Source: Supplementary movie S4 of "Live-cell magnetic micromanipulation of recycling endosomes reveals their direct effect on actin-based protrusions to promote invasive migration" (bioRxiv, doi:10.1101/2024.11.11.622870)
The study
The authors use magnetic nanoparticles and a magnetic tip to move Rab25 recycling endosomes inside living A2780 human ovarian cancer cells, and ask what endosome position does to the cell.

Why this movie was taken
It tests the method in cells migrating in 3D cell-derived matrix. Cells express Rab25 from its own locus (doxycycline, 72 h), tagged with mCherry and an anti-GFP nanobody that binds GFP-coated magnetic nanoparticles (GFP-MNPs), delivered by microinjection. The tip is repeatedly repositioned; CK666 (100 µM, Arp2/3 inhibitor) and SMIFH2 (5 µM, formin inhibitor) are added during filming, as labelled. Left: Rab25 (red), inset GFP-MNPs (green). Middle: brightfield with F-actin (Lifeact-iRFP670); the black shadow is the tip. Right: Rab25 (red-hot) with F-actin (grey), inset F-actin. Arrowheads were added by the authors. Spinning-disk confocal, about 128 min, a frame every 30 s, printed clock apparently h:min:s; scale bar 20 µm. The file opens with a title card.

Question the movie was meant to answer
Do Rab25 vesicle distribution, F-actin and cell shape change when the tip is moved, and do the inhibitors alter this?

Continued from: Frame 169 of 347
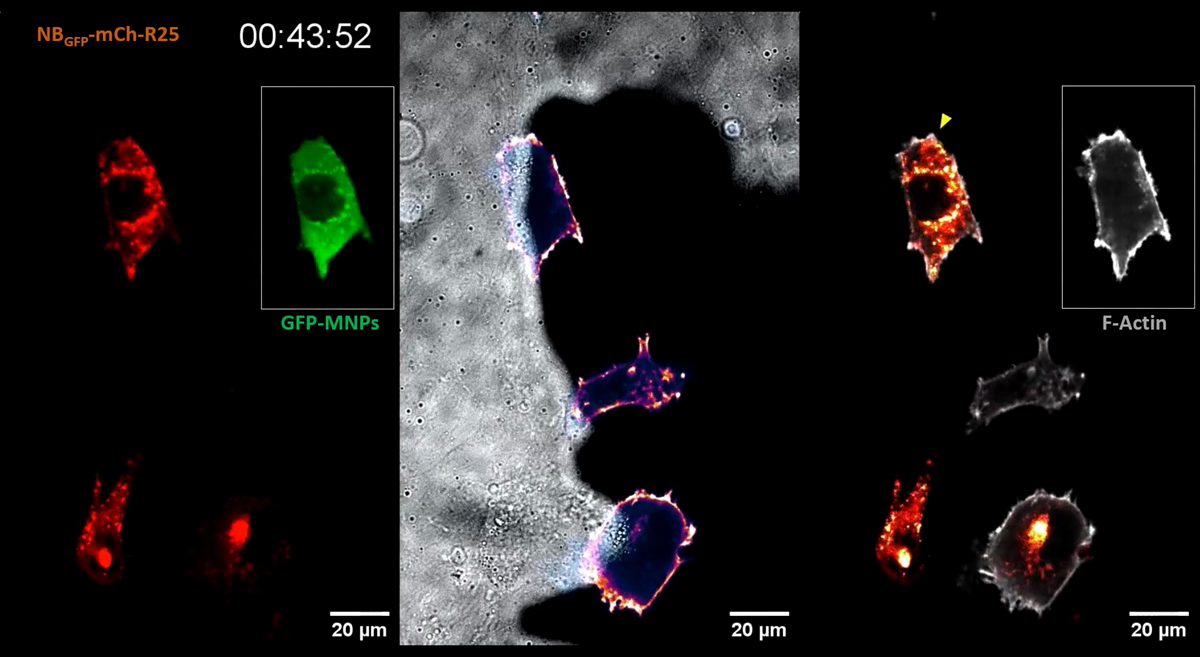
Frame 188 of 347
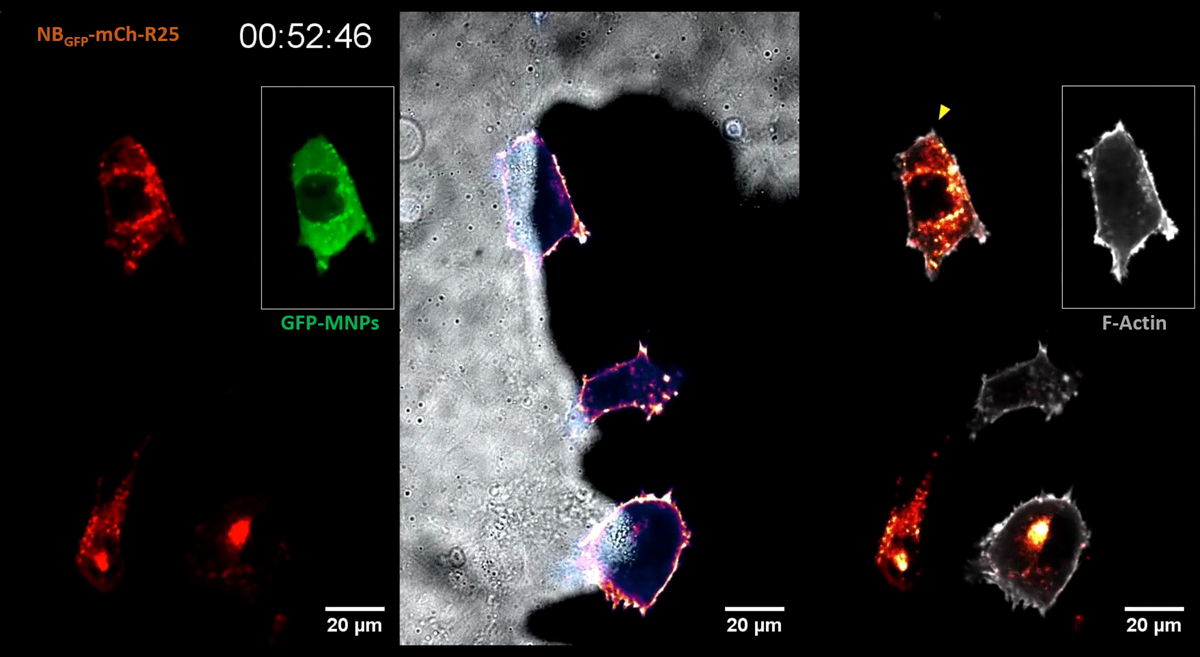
The injected cell abandons its old front and begins to sharpen the end the authors mark. Over nine minutes, with the tip nearly stationary, the old process shortens by a further 2 µm in the first four minutes and narrows; in the last minute or two a thin F-actin edge creeps about 1 µm beyond its Rab25. The formerly blunt end becomes a wedge whose F-actin-rich apex advances only about 1–1.5 µm, probably through local actin assembly. A side corner also lengthens by about 2 µm and gains F-actin and some Rab25, so growth is not confined to one end.

Rab25 and particles leave the axis of the old front without gathering at the apex. GFP-MNPs in the old process fall from about 1.8 to 1.5 times the far end, and Rab25 increases along the flank under the tip's shadow, from about 31% to 36% of the total. GFP specks cluster at the same place and the nuclear edge becomes dented there, possibly pressed by the cluster. Sideways pull thus moves endosomes sideways, yet that flank grows no protrusion except at its corner.

The elongated neighbour replaces its fork with one thin process reaching several micrometres farther. If it lacks particles, extension this large can occur without magnetic pull, so the injected cell's modest advance is suggestive rather than decisive.

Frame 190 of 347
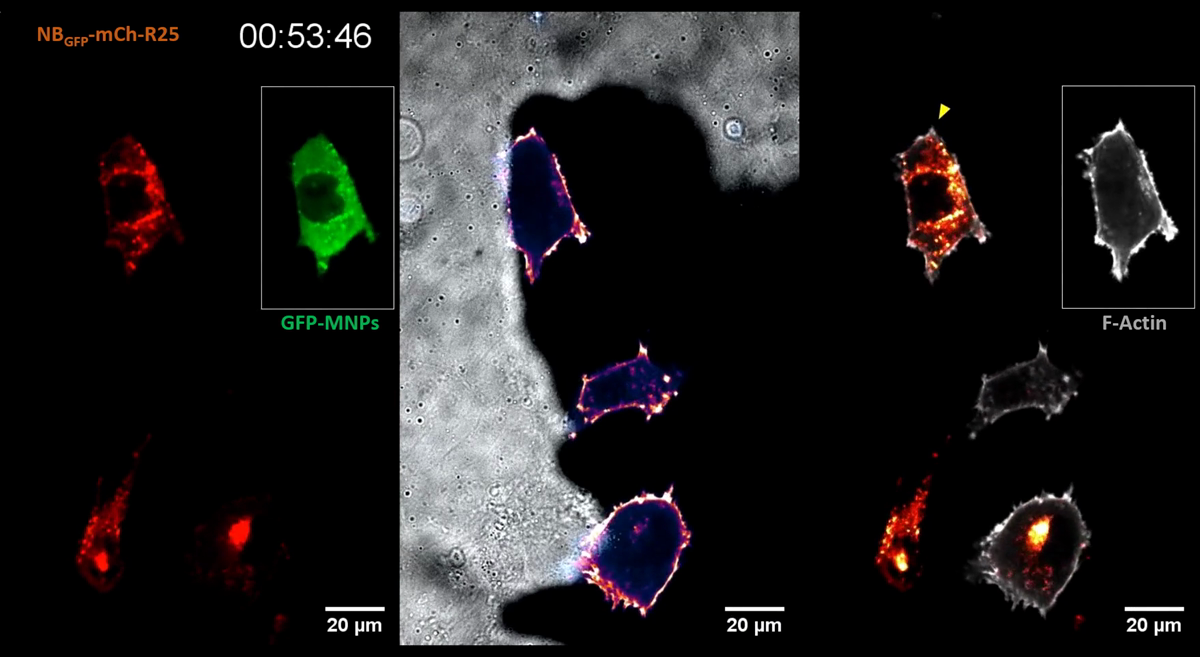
The injected cell makes only small actin changes during this minute, at both ends; the main change is the direction of the pull on it. The magnetic tip slides sideways by roughly 8 µm in two similar steps, and its shadow again covers almost the whole cell, ending about 10 µm beyond the apex the authors mark. The sideways pull toward one flank should therefore weaken, leaving force directed more upward and perhaps toward that apex, though the tip's height is still unknown.

The F-actin apex gains a little under 1 µm, and the old process extends its Rab25-poor actin edge by about as much, so this minute favours neither end. Rab25 endosomes still ring the nucleus and line the flank that was under the shadow, without shifting toward the apex, and GFP-MNP specks stay on the same flank. One minute is probably too short for endosomes to be dragged through crowded cytoplasm against motors and tethers, so this is a fresh starting point, not evidence against a response. The neighbours also keep their shapes and Rab25 clusters.

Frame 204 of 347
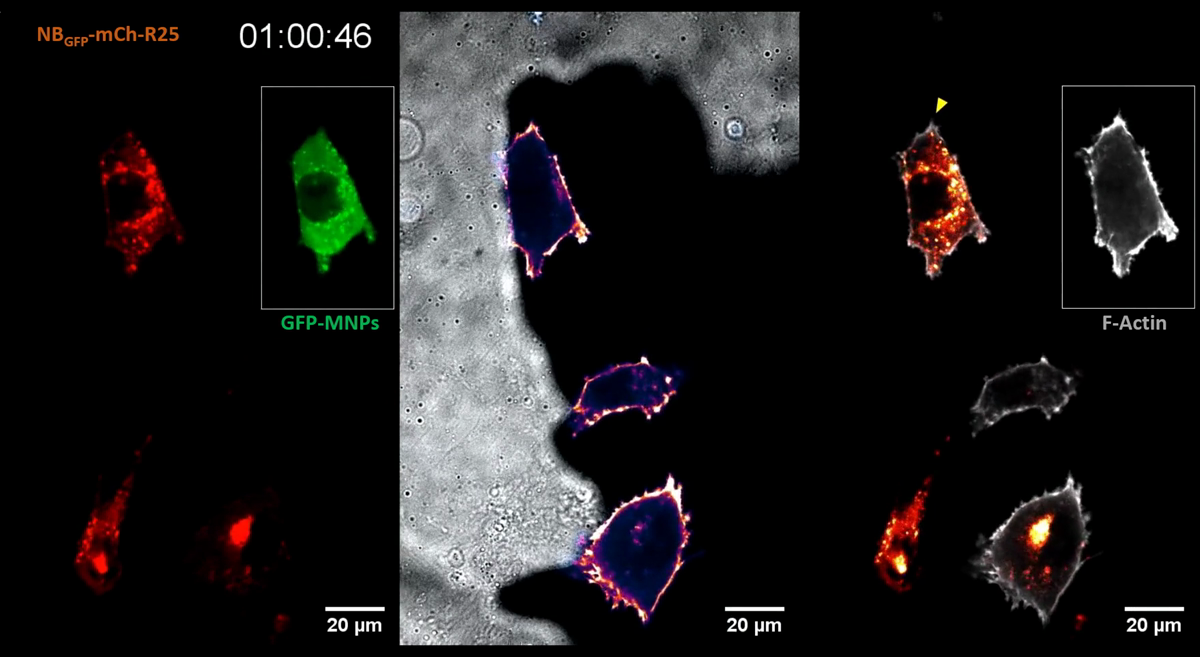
The injected cell is creeping slowly toward the end the authors mark. Over seven minutes its F-actin-rich apex advances by about 2 µm and sharpens. The old process extends its actin edge for two more minutes, then shortens, ending about 1 µm shorter as a narrow stub, probably through disassembly or contraction. The magnetic tip drifts a few micrometres in the same direction, so the pull may now favour the apex slightly more.

The apex again moves without visible loading of endosomes. Rab25 rings the nucleus and stays densest along the flank, at about 37% of the total, and GFP-MNP specks lie on the same flank while the old stub keeps losing its particle enrichment. Either a few vesicles are enough, or the advance does not depend on Rab25 enrichment at the apex itself.

The larger neighbour strengthens the second reading. It pushes one corner out by about 4 µm, thickens F-actin along the adjoining flank and becomes more angular, yet keeps its main Rab25 cluster beside the nucleus. If it lacks particles, actin protrusion larger than the injected cell's needs neither magnetic pull nor large-scale Rab25 relocation.

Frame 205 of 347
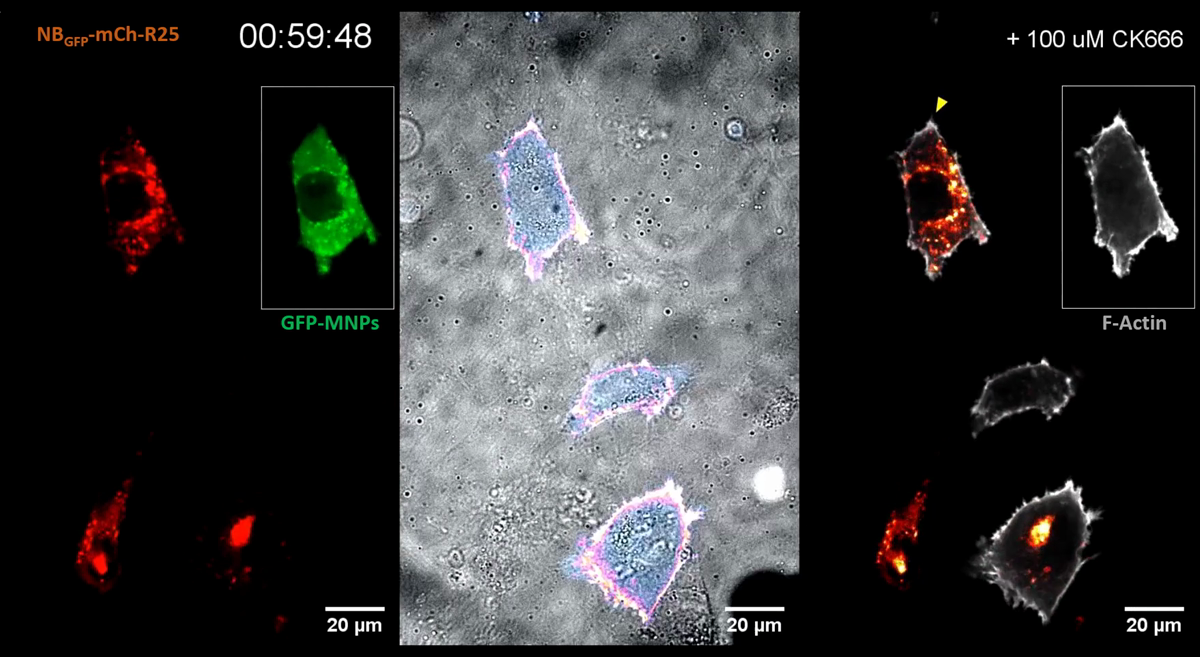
All cells are now labelled as being in CK666, but their actin has not yet visibly responded. The injected cell keeps its F-actin-rich apex, side corner and stub, and both neighbours keep their spikes and cortical rims. CK666 holds Arp2/3 inactive, blocking new branches rather than cutting existing filaments, so older networks must first turn over. The clock steps back 58 seconds at this join, so the true exposure time is unknown; the near-identical outlines suggest it is short.

The magnet is also withdrawn: its shadow no longer covers any of these cells, leaving only a dark edge beyond the larger neighbour that is probably the parked tip. With pull probably much weaker, any later loss of protrusion could reflect drug or magnet removal until the tip returns.

Rab25 haze and faint puncta dim at the injected cell's apex, but also in the larger neighbour and the elongated cell, so restarted imaging or focus is likelier than endosomes relaxing away from the magnet; the bright Rab25 along the flank stays. This is the CK666 baseline.

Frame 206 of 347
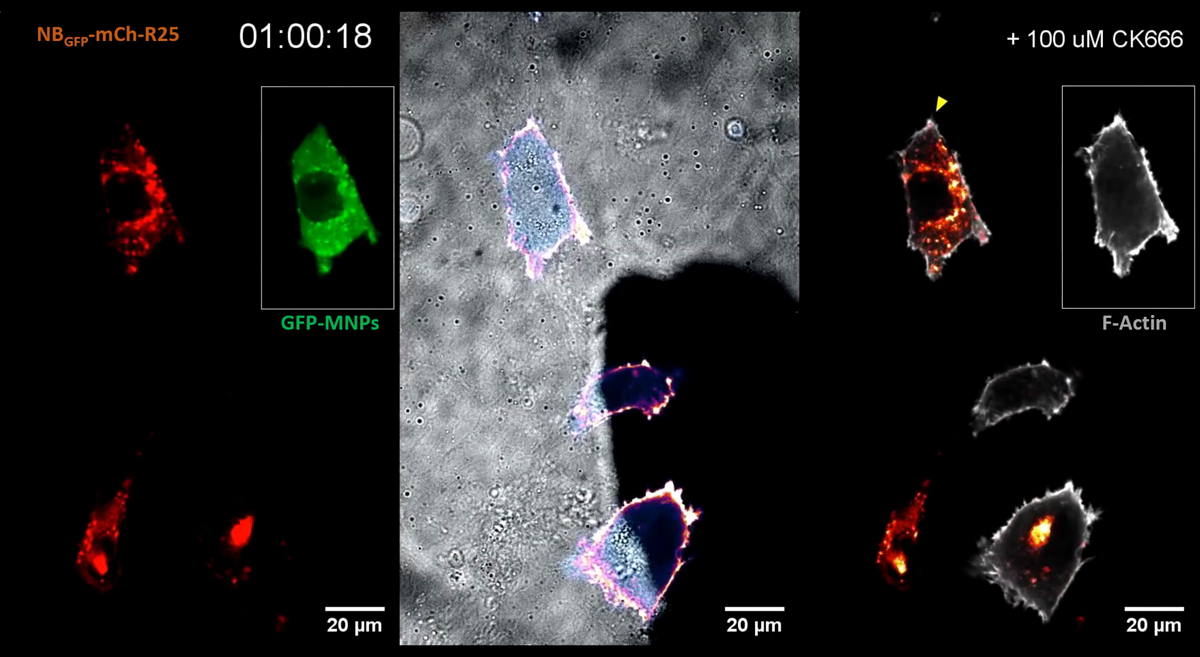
The injected cell has not yet responded to either CK666 or the returning magnet; what changes in these 30 seconds is the force on its Rab25 endosomes. The tip comes back partly over both neighbours and stops roughly 18 µm from the injected cell's side corner and 25 µm from the old stub, but about 60 µm from the apex the authors mark. Pull should therefore rise sharply toward the corner and stub, away from that apex.

Rab25 still rings the nucleus and lines one flank, GFP-MNP specks lie along the same flank over a diffuse background, and F-actin keeps its apex, corner and spikes. The neighbours also keep their spiky cortices, so Arp2/3 inhibition has not visibly remodelled actin in any cell. Corner and stub are now the places to look for endosome recruitment with or without actin growth.

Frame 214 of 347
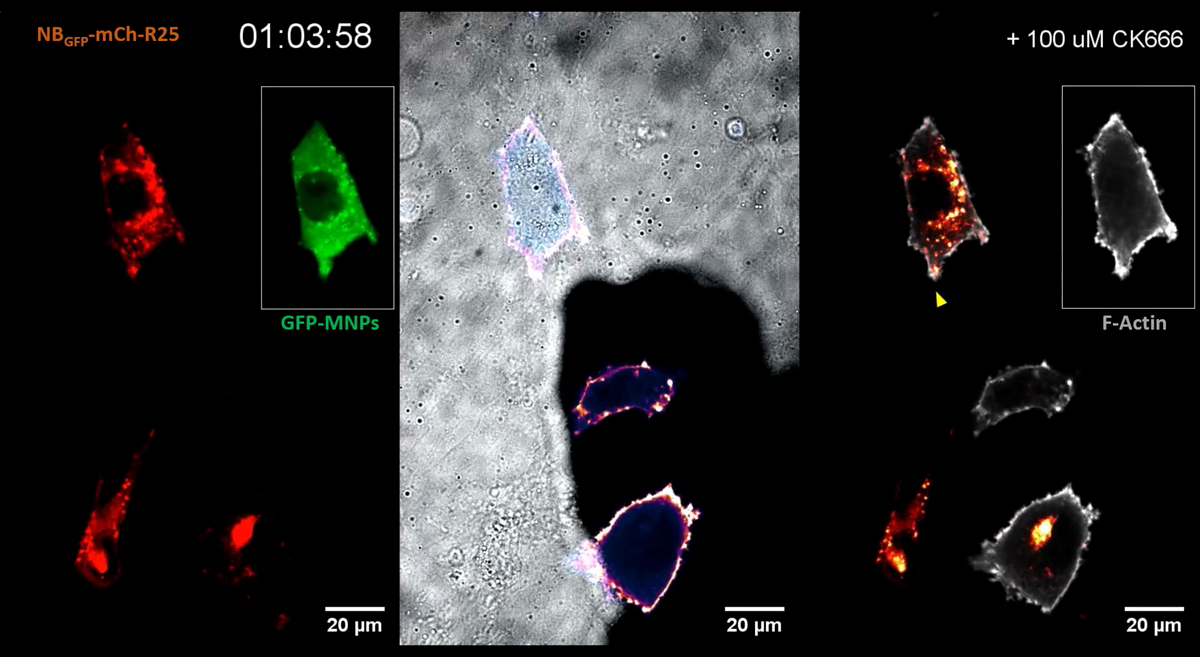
The injected cell has not visibly extended toward the repositioned magnet, even with Arp2/3 inhibited for nearly four more minutes, but its cytoplasm and particles begin to refill the old stub. The tip moves abruptly at 01:02:18, briefly covering the stub, then backs off to roughly 12–15 µm from both stub and side corner. The strongest pull should now act on this end, where the authors have moved their arrowhead.

GFP-MNPs reach about 1.5 µm farther into the stub and brighten there relative to the far end, and Rab25 looks somewhat fuller in it. Part of the advance comes before imaging restarts at the last frame, as expected if particles and perhaps endosomes were being drawn in. The restart also brightens Rab25 in the neighbours, so the Rab25 gain itself is less secure. Most Rab25 puncta still line the nucleus and the tip-side flank.

F-actin persists at the stub, corner and apex, though the apex and flanks look slightly smoother, perhaps from early loss of branched actin. Both neighbours under the tip keep spiky cortices, consistent with formin-built filaments surviving CK666 or with slow turnover.

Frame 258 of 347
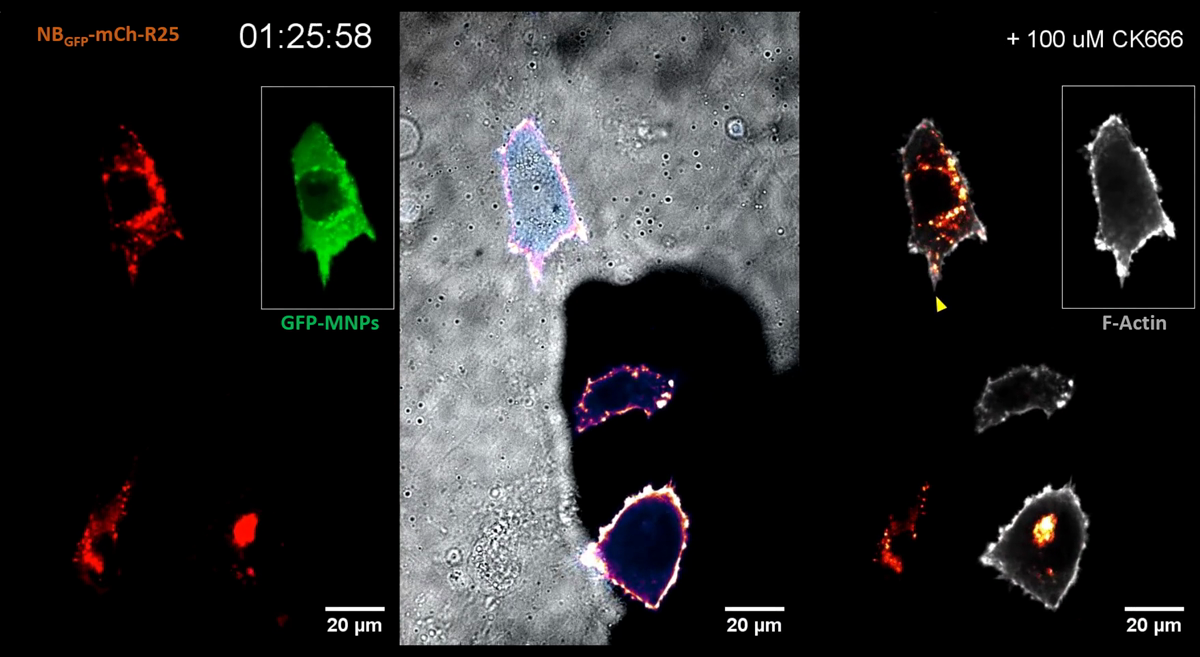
The injected cell now extends toward the magnet despite CK666. Over 22 minutes, with the tip nearly stationary, the old stub grows by about 3 µm into a narrow F-actin spike, mostly after the first seven minutes. The side corner and opposite apex barely move. If CK666 is working, the spike does not need Arp2/3-built branches, and its slender shape suggests linear filaments, probably from formins. Passive stretching by pulled particles is another possibility.

Some Rab25 puncta and diffuse GFP-MNPs enter the spike, but most Rab25 stays beside the nucleus, including a band between it and the spike's base. The stub's early Rab25 brightness does not build, so my hint of recruitment remains weak.

The neighbours under the tip extend no comparable process, making this growth more specific than earlier advances. Cortical F-actin becomes more beaded, especially in the smaller neighbour, consistent with loss of branched actin. The elongated neighbour's Rab25 dims and breaks into puncta, possibly from focus drift or bleaching.

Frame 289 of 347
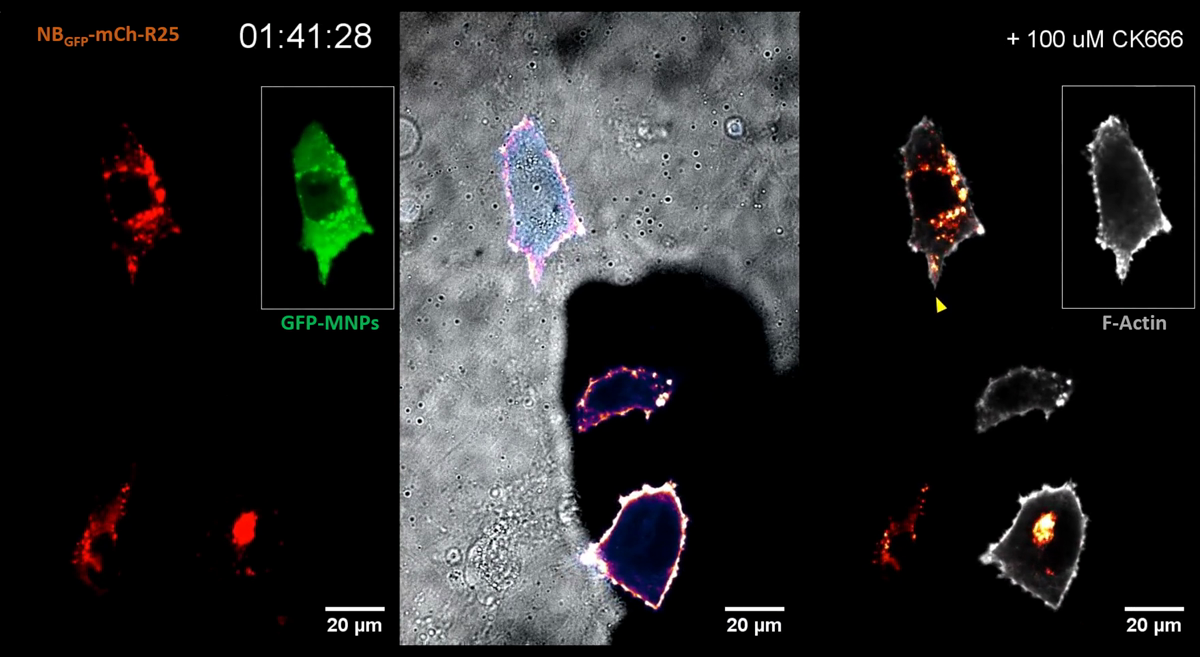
The injected cell has stopped extending toward the magnet and, near the end of the interval, its spike begins to give way. For about ten minutes the spike keeps its length although the tip has not moved; in the last five or so its particle-filled core recedes by about 1 µm, leaving a finer actin tip. Steady pull is therefore not enough for continued growth, and under CK666 alone the spike is already no longer fully maintained. Bundled filaments anchored to the matrix probably stabilise it, with magnetic tension possibly contributing. The side corner, also near the tip, shortens by about 1 µm and loses some Rab25 signal.

Rab25 endosomes stay mainly along the tip-side flank and in the band between nucleus and spike, where they look clumpier, perhaps through clustering. A few remain in the spike, but their share does not build up there. GFP-MNPs become slightly brighter in the whole magnet-facing half relative to the far end.

The neighbours barely change outline either, whereas the larger one pushed out about 4 µm in seven minutes before CK666. This shared quiet fits loss of Arp2/3-driven protrusion, although cells also paused without drug, so it is not conclusive.

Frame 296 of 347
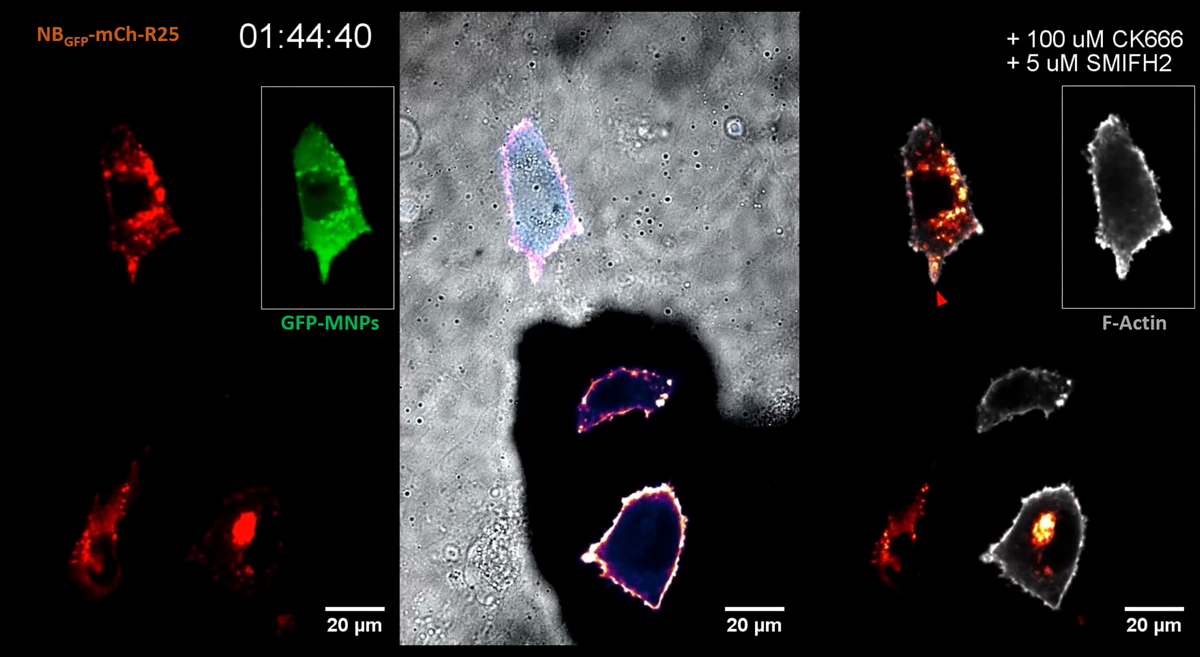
The cells have now been given SMIFH2 on top of CK666, but three minutes with both labelled produce no marked actin response. The injected cell keeps its F-actin spike, side corner and cortical beads, and the neighbours keep their spiky rims. The spike is about 1 µm shorter than before, continuing a recession that began under CK666 alone, and most of the step falls across the restart, so it cannot be credited to SMIFH2. Blocking formin-driven assembly does not cut existing filaments, so a bundled spike could persist until it turns over.

The magnetic tip sweeps sideways in steps, passing within about 2–4 µm of the spike at 01:42, then backs off to roughly 13 µm directly ahead of it rather than diagonally beside it, so pull should align better with the spike's axis. Even the close pass triggers no extension. Rab25 brightens abruptly around the nucleus and in the spike, but also in both the larger and elongated neighbours, whose fainter structures reappear. Restarted imaging or refocusing is likelier than recruitment, and makes focus a better explanation than bleaching for the elongated cell's earlier dimming.

GFP-MNP specks stand out more along the Rab25-rich flank and perinuclear band, consistent with particles on endosomes.

